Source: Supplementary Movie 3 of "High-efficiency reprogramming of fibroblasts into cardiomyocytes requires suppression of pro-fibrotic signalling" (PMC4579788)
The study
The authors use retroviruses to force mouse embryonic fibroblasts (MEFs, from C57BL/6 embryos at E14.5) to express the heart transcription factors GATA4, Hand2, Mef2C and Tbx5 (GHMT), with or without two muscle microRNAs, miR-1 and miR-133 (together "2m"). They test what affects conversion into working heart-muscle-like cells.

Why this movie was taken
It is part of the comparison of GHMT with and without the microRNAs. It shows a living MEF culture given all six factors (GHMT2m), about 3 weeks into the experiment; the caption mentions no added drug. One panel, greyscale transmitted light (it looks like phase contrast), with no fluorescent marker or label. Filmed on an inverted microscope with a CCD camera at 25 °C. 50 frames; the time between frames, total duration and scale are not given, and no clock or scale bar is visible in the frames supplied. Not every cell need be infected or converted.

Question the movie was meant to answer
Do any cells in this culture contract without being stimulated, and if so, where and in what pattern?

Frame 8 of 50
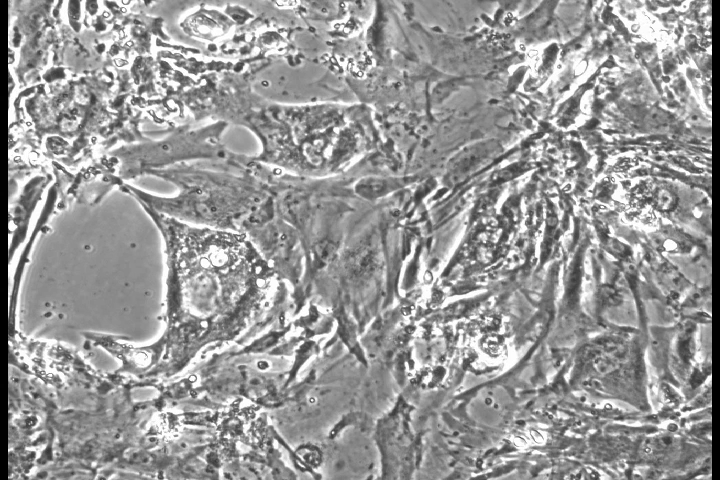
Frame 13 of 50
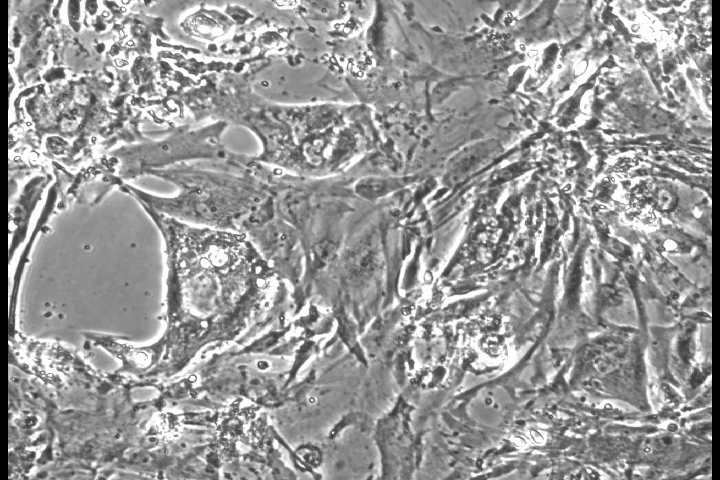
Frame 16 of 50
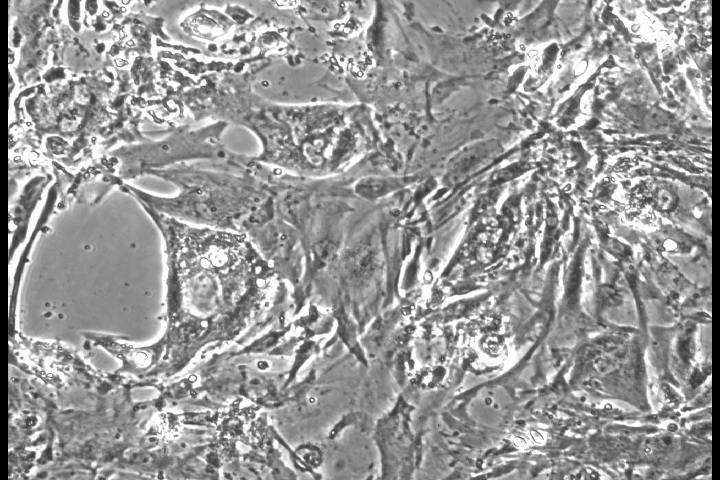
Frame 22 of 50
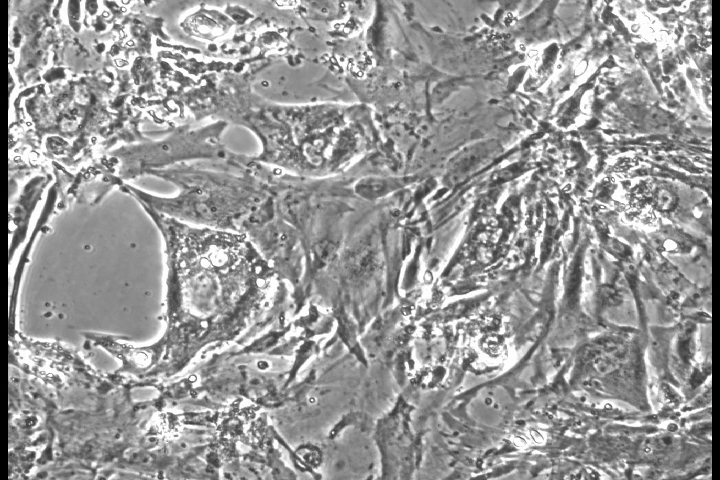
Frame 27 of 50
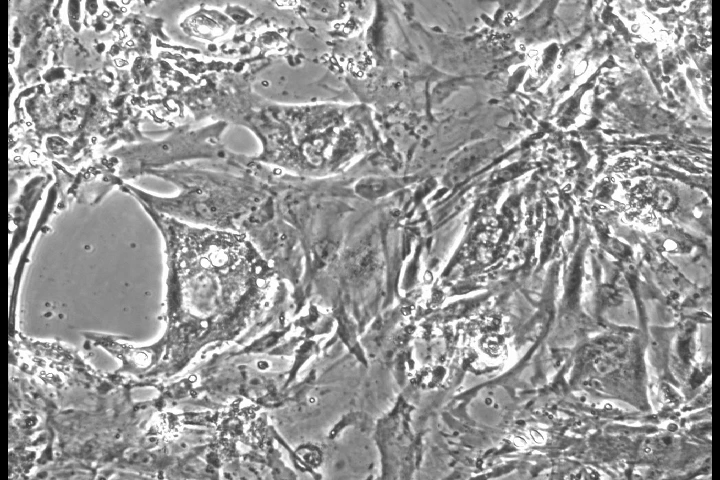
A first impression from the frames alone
The cluster's non-transmitted contractions fall at the same phase of the oval cell's wave. The cluster base moves at about frames 2-4 and 22-24, each followed by a band in the oval cell. It moves again, more weakly, at about frames 11-12 and 31-32, each time while the band is near the oval cell's middle, about 8-9 frames after the transmitted beat. The notes explain the failure to transmit by refractory stores. The repeated timing allows other readings: a paired rhythm at the source whose second beat is blocked, a retrograde stimulus from the oval cell, or passive tugging or recoil as the oval cell contracts. These would be inferred from two cycles only; the third cycle looks less regular.

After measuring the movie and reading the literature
Neighbour cell misses alternate waves from beating cluster
In one short movie of fibroblasts turned into heart-like cells, a small cluster contracted about every nine frames while the neighbouring oval cell answered three of those waves and ignored two, both arriving while its own previous wave was still under way.

The tests that would settle the cause (calcium or voltage across the border, pacing, cutting the border, many cycles) cannot be run on this unlabelled 50-frame movie. What follows concerns one cluster and one oval cell.

Contractions travel through the cluster and on into the oval cell. Six cluster waves were seen: three were answered by the oval, two were not, and the last, at 47.5, came too late for an answer to be filmed. The two unanswered waves reach the cluster exit at 11.5 and 31.5, two to three frames after the oval's own wave has entered, with its band at x=299 and 307. The first reader's observation is therefore right, on two cases.

The plainest explanation is a source beating every 7-11 frames and a neighbour still recovering when every second wave arrives. The same timing then follows by itself; no paired rhythm is required. In both failures the border strip stays near resting level, while all three successes move base, border and oval in turn. Recovery as the cause is inferred.

The alternatives of a backward stimulus or a passive tug are disfavoured: both unanswered movements begin inside the cluster and skip the border. The base repeats its left-then-right displacement, so it is not merely relaxing.

Several measurements go against a neat account. At 1.5-2.5 the entry side of the oval moves at up to half its maximum without the wave crossing the cell, yet the next entry succeeds about eight frames later. The base is already weak in both failures (0.28 and 0.47), so the wave may fade before it reaches the oval. A small border movement at 38.5-39.5 precedes the third answered base wave, shortly after the oval's wave ends, so that wave is not a clean control against backward stimulation. There is also a small extra movement near 16.

Where the second beat comes from is open. Activity appears to circle the cluster in one of two cycles; a gap in the other and two-way spread favour a focus.

None of five other movies shows a clear 2:1 pair. The paper counts beating cells and, in what I viewed, does not describe transmission or its failure. Rate-dependent block and lost synchrony are known in primary cardiac cultures, so this is at most a new case of a known kind.

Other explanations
1) Fading conduction in the base, oval recovery irrelevant: about 15%. For: base 0.28 and 0.47 in the two failures. Against: the censored-case base (0.52, still rising at the end) and third answered base (0.65) overlap little with a clear threshold; too few events to decide.
2) Re-entry within the cluster as the SOURCE of the second beat (about 15%, compatible with the main explanation of the block). For: near-continuous path round the cluster in 1 of 2 cycles (3.5 -> 7.5 -> 10.5). Against: a gap in the other (27.5 to 30.5) and spread along both arms at 22-26 and 40-45.
3) Special paired rhythm at the source: below 10%; intervals 8, 11, 9, 9, 7 are not clearly short-long.
4) Retrograde stimulus from the oval: about 5%. Border strip is quiet in 2 of 2 unanswered events and the movement starts deeper in the cluster. Against my rejection: small border movement at 38.5-39.5 came before the base wave at 42.5, and the oval's previous wave had only just ended (residue to about 38.5), so that wave is not a perfect oval-silent control.
5) Passive tug or recoil: about 5%. It predicts simultaneous movement greatest at the border; 0 of 2 showed that. Sub-pixel displacements allow no strain map.
6) Two independent beaters coinciding: about 5%; 3 of 3 oval entries follow border movement.
7) Compression artefact: below 2%.

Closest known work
Nearest opened: PMC11458432 (passages): paced primary cardiac cultures show slowing and local conduction block as the period shortens. Same: rate-dependent block. Differs: paced, primary tissue, calcium/tissue scale.
PMC3123623 (passages): cardiomyocytes joined by fibroblasts synchronise, slow, and sometimes lose synchrony. Same: imperfect transmission between beating cells. Differs: no wave phase, no reprogramming.
PMC4452796 (passages): ectopic sites and spontaneous re-entry in rat cardiomyocyte monolayers. Differs: mm scale, primary cells.
PMC8196160 (passages): tiny contraction waves between main beats (<100 ms, <30 nm); different scale and within cells.
PMC5644204 (opened): background on conduction slowing and block in mixed cultures.
PMC5783887 (abstract only): clinical 2:1 conduction.
Left as new: only the setting, one pair of presumed reprogrammed cells seen in phase contrast. No open title or abstract I searched reports it; closed literature was not searched.

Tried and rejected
Mean-intensity traces (too noisy). Optical flow (sub-pixel; sign only). Rejected on recheck: my claim that the third cycle repeats an unanswered event (movie ends before an answer could appear), the P value as evidence, and a clean fixed recovery time (early partial oval event). Searched 5 other movies for a 2:1 pair: none clear. No real-time rate or speed: no scale or frame interval.

